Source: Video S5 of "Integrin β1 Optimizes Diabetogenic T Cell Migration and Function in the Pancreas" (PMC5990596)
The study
The authors use intra-vital 2-photon microscopy in anaesthetised mice to follow T cells that recognise an antigen (HA) expressed by pancreatic beta cells, and ask what governs their movement in the pancreas. Naive HA-specific T cells are transferred into sub-lethally irradiated InsHA-mCherry mice.

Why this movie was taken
It compares two treatments at day 8 after transfer, in mice not yet diabetic. Left panel: isotype control antibody. Right panel: blocking anti-β1 integrin antibody (100 µg, i.v.). Recording is about 35–40 min after injection (the caption omits the unit; the text implies minutes). Green, GFP: Clone 4 CD8+ T cells. Blue, CFP: HNT CD4+ T cells. Beta cells carry mCherry, but no red channel is listed for this movie. Each image is a 180 µm Z-projection, 600 × 600 µm. Total elapsed time is 10 min, played at 8 frames/s; a title card comes first, and a clock, apparently in minutes, is printed at lower left.

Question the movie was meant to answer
How do CD8+ and CD4+ T cells move in the pancreas under each of the two antibody treatments?

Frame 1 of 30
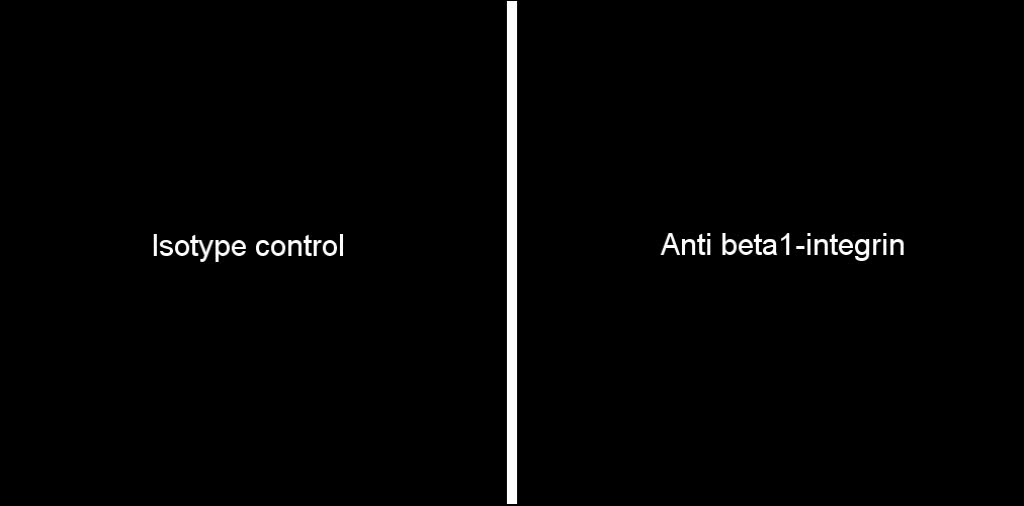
The system is a pancreas under autoimmune attack. Naive Clone 4 CD8+ T cells (GFP) and HNT CD4+ T cells (CFP), both specific for HA, were transferred into irradiated InsHA-mCherry mice, whose beta cells make HA. By day 8 the transferred cells have presumably been primed in the draining lymph node, multiplied and entered the pancreas as effectors, although the mice are not yet diabetic.

Effector T cells crawl by actin polymerisation at the front and myosin contraction at the rear, and they slow or stop when the T cell receptor engages antigen. In lymph nodes they can move largely without integrins, whereas in some inflamed tissues, such as skin, they depend on integrins that grip matrix. β1 integrins pair with different α chains to bind collagen, laminin, fibronectin or VCAM-1, so blocking β1 tests whether T cells need that grip here. If they do, they should slow down or lose persistence; if they move by squeezing and pushing through the tissue, little should change. Because the antibody is given systemically, it could also act through other β1-bearing cells, including stroma and endothelium.

No cells are visible yet: this title card only names the isotype control and anti-β1 conditions, so it says nothing about motility.

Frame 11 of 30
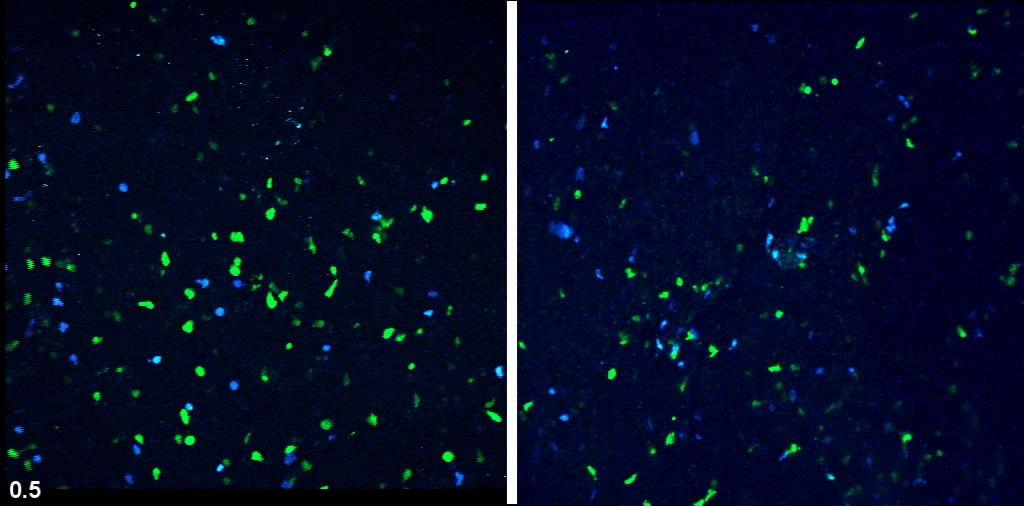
CD8+ and CD4+ effectors have already spread through the pancreas in both mice. At clock 0.5, GFP+ Clone 4 cells and fewer obvious CFP+ HNT cells lie across each field rather than in one compact mass. Most of these cells probably entered before the antibody, given only 35–40 min earlier, so their presence says little about whether β1 is needed for entry, and density differences may simply reflect the mouse or field.

Under β1 blockade, many T cells are elongated or irregular, so the shape polarity expected of crawling cells has not been abolished. Control cells range from compact to elongated. In the treated tissue, CD4+ and CD8+ cells gather around a faint rounded structure and in a looser group nearby. These could be islet edges or antigen-presenting sites, but beta cells are not shown, and the deep projection can make cells at different depths seem to touch.

One time point gives no speeds. The striped cells at the control's edge suggest tissue movement, which could mimic migration there.

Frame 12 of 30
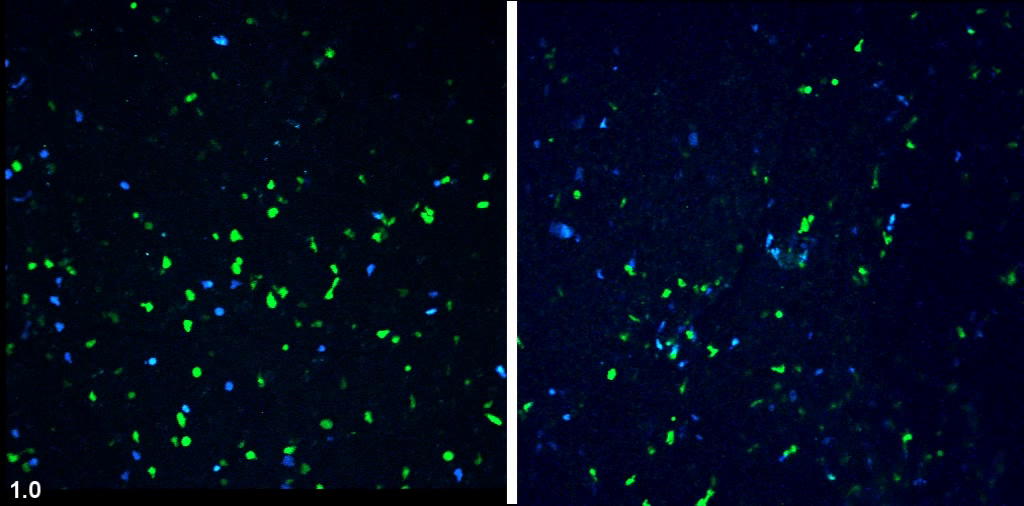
T cells in both mice are reshaping their bodies without travelling far in this half minute, as expected of cells whose actin front is probing the tissue. In the control, one Clone 4 cell goes from a short rod to a bent body with a narrow protrusion, while a two-lobed neighbour becomes a single wedge. Many others, including rounded HNT cells, barely change.

Neighbouring control cells shift together by a few micrometres, in opposite directions in the upper and lower tissue, so this is mostly tissue motion rather than crawling. The striping at that edge has gone, supporting the earlier suspicion of movement.

Under β1 blockade, some cells also change outline, but the CD4+ and CD8+ cells around the rounded structure keep their places. They may be held by antigen contact or simply be slow. Effector T cells in other tissues often cover only a few micrometres in this time, so no treatment difference can be judged yet.

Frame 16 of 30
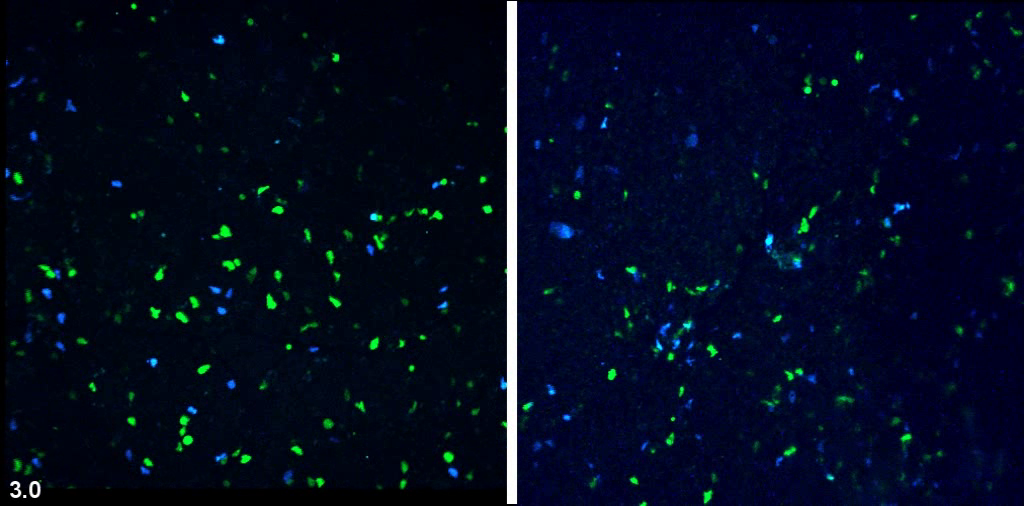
Some control effectors of both lineages have begun real crawling, beyond the shared tissue shift. Over two minutes several Clone 4 cells travel roughly 15 µm in different directions, and one HNT cell covers about 23 µm towards a Clone 4–HNT group, while nearby rounded HNT cells hardly move; tissue drift cannot explain that. One round Clone 4 cell lengthens and then advances several micrometres, as expected if actin gathers at a new front and myosin squeezes the rear. A long Clone 4 body parts into two, more likely touching cells separating than division.

Under β1 blockade, T cells still change shape: one Clone 4 cell near the looser group stretches thin, Clone 4 cells beside the rounded structure separate, and an HNT cell slides about 12 µm along its edge. Typical cells travel only 3–4 µm, against 7–10 µm in the control, and isolated cells also stay put, so antigen contact at that structure cannot be the whole explanation. Yet one HNT cell near the looser group crawls about 16 µm, as far as many controls. This hints that blockade leaves fewer cells travelling rather than stopping all of them, though the interval is short.

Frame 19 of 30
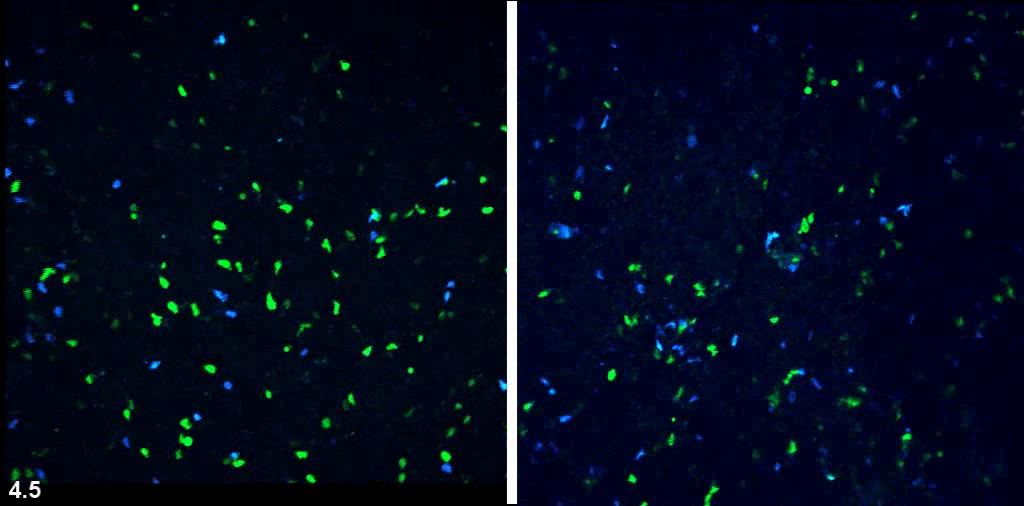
Control effectors of both lineages are now crawling with sustained direction, which points to persistent fronts rather than brief probing. Several Clone 4 cells advance steadily for about 12–15 µm in 1.5 minutes, or 8–10 µm/min in projection, and one briefly trails a thin tail, probably a uropod being pulled in by myosin. HNT cells travel at least as far, about 11–17 µm in a third of them, and the one heading for the Clone 4–HNT group has nearly reached it. Paths diverge while a round HNT cell and a round Clone 4 cell stay fixed, so this is not drift.

Under β1 blockade, most cells keep reshaping in place. A Clone 4 chain beside the rounded structure compacts, an HNT cell at its edge bends and puts out a process, and the looser group rearranges locally. The HNT cell near that group, however, keeps crawling, another 14 µm, and an isolated Clone 4 cell starts to advance by about 10 µm. Some cells can therefore still turn protrusion into travel, by residual β1, by other integrins or by squeezing. Weaker traction could explain the slower majority, but antigen arrest or differences between mice remain possible.

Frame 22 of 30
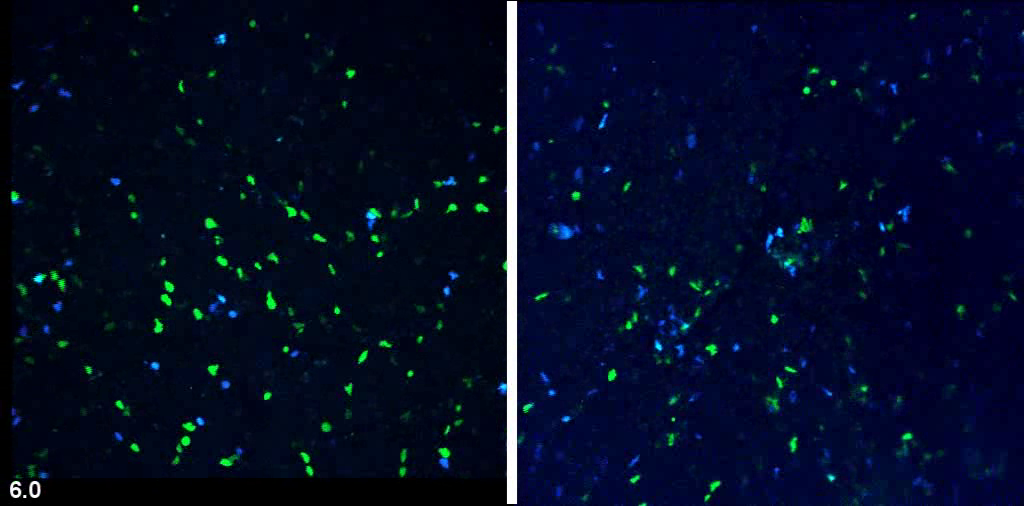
Control effectors keep crawling, and their paths bring cells together as well as apart. Over 1.5 minutes two Clone 4 cells close from roughly 30 to 15 µm apart and end nearly touching, while a nearby round HNT cell barely moves. In the upper tissue, the HNT cell that had been crawling steadily reaches the Clone 4–HNT group and touches the resident HNT cell. At the tissue edge another HNT cell meets a Clone 4 cell, so GFP and CFP overlap there. Such meetings could be contacts, but the depth projection cannot separate them from cells passing over one another.

Under β1 blockade, an arc of Clone 4 cells breaks into separate rods. Close by, an HNT cell draws out into a rod and crawls about 17 µm, and an isolated Clone 4 cell advances about 15 µm, both near 10 µm/min, which is as fast as the brisk controls. Most other isolated cells, and the main HNT body at the rounded structure, hold their places. Blockade thus goes with fewer moving cells while the fastest ones keep pace, so uniform loss of traction is too simple; antigen arrest or a mixed population could contribute.

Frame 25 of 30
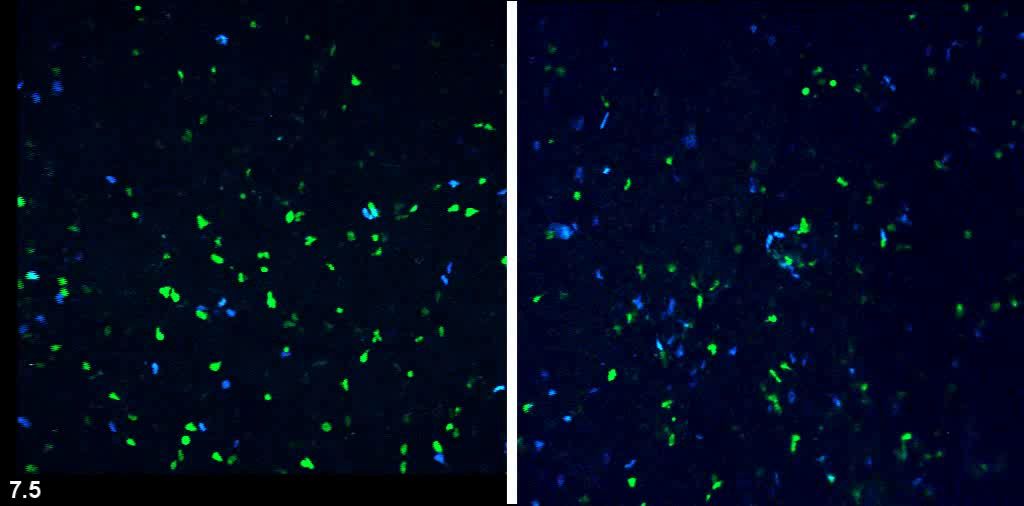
Control effectors of both lineages keep crawling, now including CD4+ cells moving in company. Two Clone 4 cells close from about 34 to 20 µm apart over 1.5 minutes, mostly because one advances steadily at 8–10 µm/min, so its front is persistent. An adjacent pair of HNT cells lengthens from compact shapes and shifts 9–14 µm the same way, while Clone 4 cells close by do not follow. Elsewhere a Clone 4 rod rounds up, briefly drawing out a thin tail, as expected when myosin contracts the rear. In the upper tissue the arriving HNT cell has settled beside the resident one, making two CFP+ bodies against one Clone 4 cell; at the tissue edge a separate Clone 4–HNT overlap persists. Both favour contact over passing, though depth is unresolved.

Under β1 blockade, an HNT cell thins into a rod without leaving its place, and isolated Clone 4 and HNT cells far from the rounded structure hardly move. Two other HNT cells crawl 13–16 µm in the same time, so CD4+ motility is not abolished. Stillness away from that structure argues against antigen contact there as the only cause, and striping affects some treated cells, making shifts of a few micrometres unreliable.

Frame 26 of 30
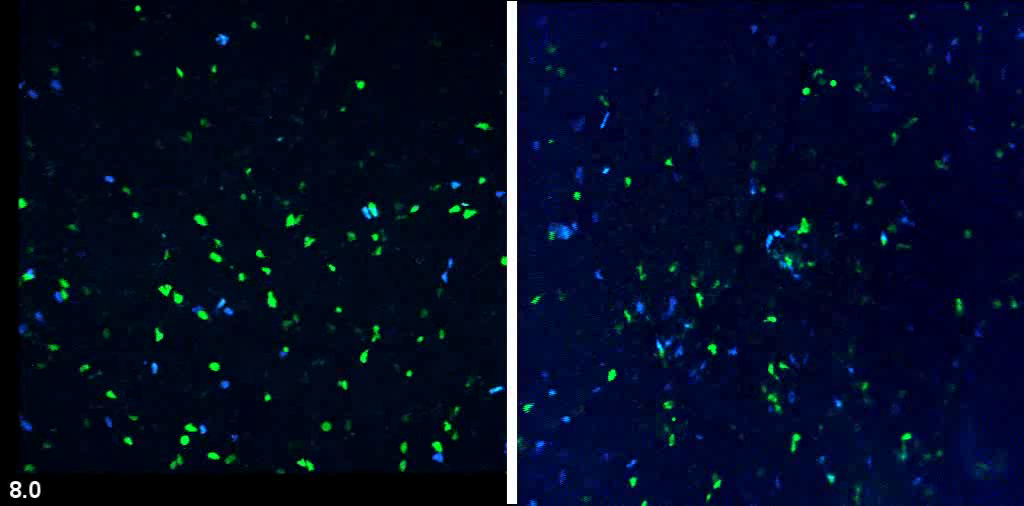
Control effectors of both lineages stay polarised, and the paired CD4+ cells keep advancing. The leading HNT cell thins and moves about 5 µm in half a minute while its follower lengthens and shifts less, against nearly stationary Clone 4 cells, so tissue drift does not explain it. A pointed Clone 4 cell rounds up as its centre moves several micrometres, probably one contraction step of crawling, and two touching Clone 4 cells separate. In the upper tissue the two parallel bodies are both HNT cells, with the Clone 4 cell pressed along one of them. Elsewhere in this model, three-cell contacts of CD4+, CD8+ and antigen-presenting cells were found in fixed pancreas [PMC5778106], so a shared presenting cell is possible here, though none is labelled.

Under β1 blockade, a Clone 4 cell in the looser group stretches obliquely and shifts only a few micrometres, while isolated HNT cells and cells at the rounded structure keep their places. An HNT cell near the looser group moves about 6 µm, still crawling. Half a minute adds little to the comparison. The higher CFP background there is diffuse, so it does not mean more CD4+ cells.

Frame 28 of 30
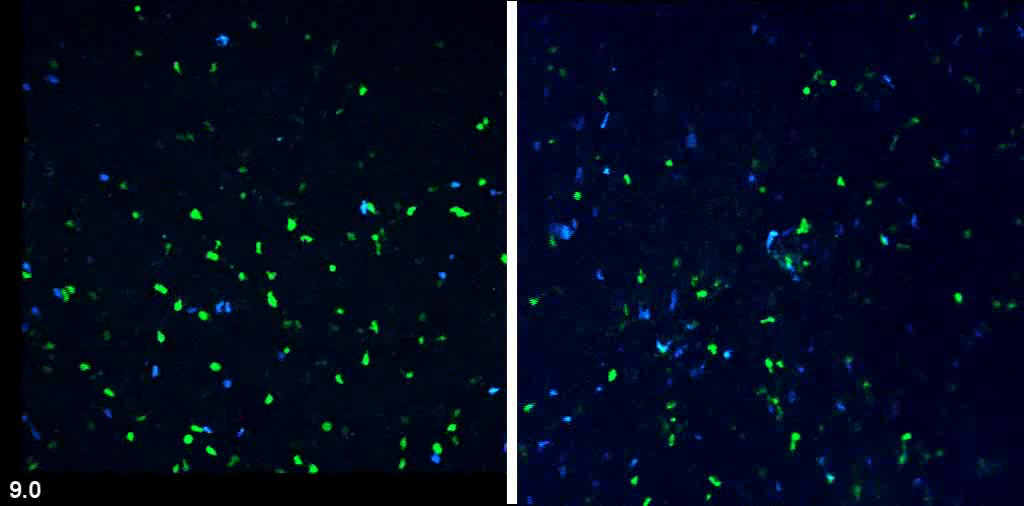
Control effectors are now parting from neighbours, so the contacts formed earlier are often brief. Two HNT cells that looked joined draw apart from roughly 17 to 24 µm over the minute, and both shorten, as expected if myosin retracts their elongated bodies. Two neighbouring Clone 4 cells also widen their gap by about 8 µm, a separation that a shared shift would not produce. Many cells in the upper control tissue do move about 2 µm the same way, however, and this is probably tissue drift. Two other Clone 4 cells come to look like one body, through contact or overlap in depth. The Clone 4 cell and the HNT cells gathered beside it stay together, so that contact outlasts most others.

Under β1 blockade, a Clone 4 cell in the looser group rounds up and an HNT cell there becomes branched, so their cortex remains active. One HNT cell near that group advances about 10 µm and an isolated Clone 4 cell about 9 µm in the minute, so full crawling steps still occur in both lineages. They are exceptions: most isolated cells, and most at the rounded structure, move less than 2 µm, too little for this minute to separate weak traction from antigen arrest or differences between mice.

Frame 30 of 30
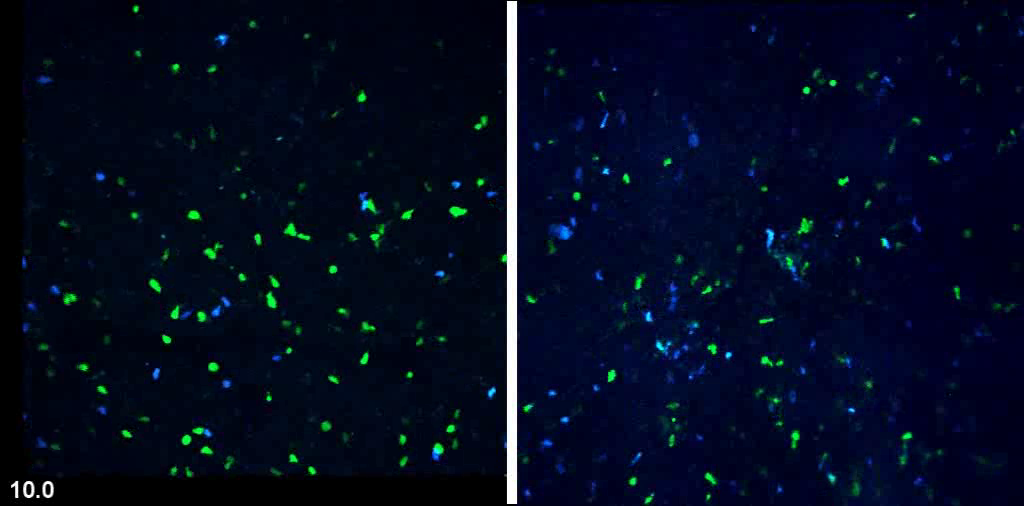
Control effectors of both lineages remain motile to the end of the recording and keep changing partners. A two-lobed HNT profile resolves into two cells, and in the upper tissue one HNT cell begins to pull away from the Clone 4 cell while another stays against it. A Clone 4 and an HNT cell that lay close together also part. Other Clone 4 cells stay put, so migration remains mixed.

Under β1 blockade, a Clone 4 cell near the looser group lengthens and advances about 7 µm, and an HNT cell moves about 13 µm, ending a path of nearly 60 µm from its start. More often, cells stretch, round up or turn in place, and most at the rounded structure stay there.

Across the ten minutes, control cells of both lineages typically end about 30 µm from their start, treated cells about 3 µm. About half of the treated cells that can be followed for most of it never leave a 4 µm range, against fewer than one in ten controls, yet a minority travels 30–70 µm. The simplest guess is that β1–matrix grip lets most cells turn protrusion into efficient travel, with some able to do without it. More mice and matched fields are needed, because cells in this model are slower near and within islets for other reasons [PMC5778106].

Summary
Clone 4 CD8+ (GFP) and HNT CD4+ (CFP) effectors were already spread through both pancreases at clock 0.5. Effector T cells generally crawl by actin-driven protrusion and myosin contraction, and β1 integrins can grip matrix so that these forces move the cell.

In the control, the first half minute showed mainly shape change and tissue shift. By 3.0, several Clone 4 cells had travelled about 15 µm in differing directions and one HNT cell about 23 µm. By 4.5 cells of both lineages held 8–10 µm/min in projection. From 6.0 to 10.0 cells met and parted, while others stayed fixed.

Under β1 blockade, both lineages kept stretching, rounding and rearranging, but most barely travelled, both at a rounded structure and in isolation. A minority crawled persistently throughout: two HNT cells ended roughly 60 and 70 µm from their start, and two Clone 4 cells 45–50 µm. The actin–myosin machinery therefore seems active, and weaker traction probably holds back most cells but not all.

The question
With isotype antibody, CD8+ and CD4+ cells move in a mixed way: many crawl in individual directions, others pause, and CD4+ cells travel at least as far as CD8+ cells. Under anti-β1, displacement over three minutes falls from about 10 to 4–5 µm for CD8+ cells and from about 13 to 4–6 µm for CD4+ cells. About half of the cells followed for seven minutes or more end within 4 µm of their start, against fewer than one in ten controls. Blockade therefore goes with many more arrested cells, while a few keep control-like speed.

The movie answers partly. Frames 16, 19 and 25 best show control crawling; frames 12, 22, 26 and 30 show treated cells holding position, with the exceptions clearest from 16 to 25. A companion recording of the same study, with integrin-blocking RGD peptide, also shows about half the minute-to-minute step of its DGR control, which supports a role for integrins. Tissue drift, depth projection and one field per treatment still prevent a causal claim. Field position matters too: elsewhere in this model CD8+ and CD4+ cells moved similarly far from islets, CD4+ cells arrested more in exocrine tissue close to them, and both were slow inside them [PMC5778106]. A treated field nearer an islet would look slower without any drug effect.

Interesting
1. In the treated pancreas, both lineages stay around a faint rounded structure, roughly 50 µm across, from 0.5 to 10.0, though one HNT cell puts out and withdraws a process and another slides along its edge. It could be a small islet, a vessel or an antigen-presenting site. Their persistence is fairly certain, its identity is not. Imaging mCherry, vessels and antigen-presenting cells, with non-HA-specific T cells as a comparison, would test this.

2. In the control's upper tissue, a second HNT cell crawls over 50 µm in about five minutes to join an HNT cell and a Clone 4 cell that lie together; the three stay close until about 9.5, and one HNT cell starts to leave by 10.0. This could reflect CD4 help or a shared presenting cell. Confidence in the approach is high, in true contact low because depth is unresolved. Single z-planes, calcium reporters and MHC class II blockade would help.

3. Some round Clone 4 cells barely move in either mouse, including two in the upper treated tissue, and many treated cells are almost completely still beside brisk crawlers. Immobility is clear, but these cells could be antigen-engaged, confined or dying, and they weigh heavily on any average. Comparing calcium, viability and vessel labels before and after antibody in the same field would separate these states from β1 loss.

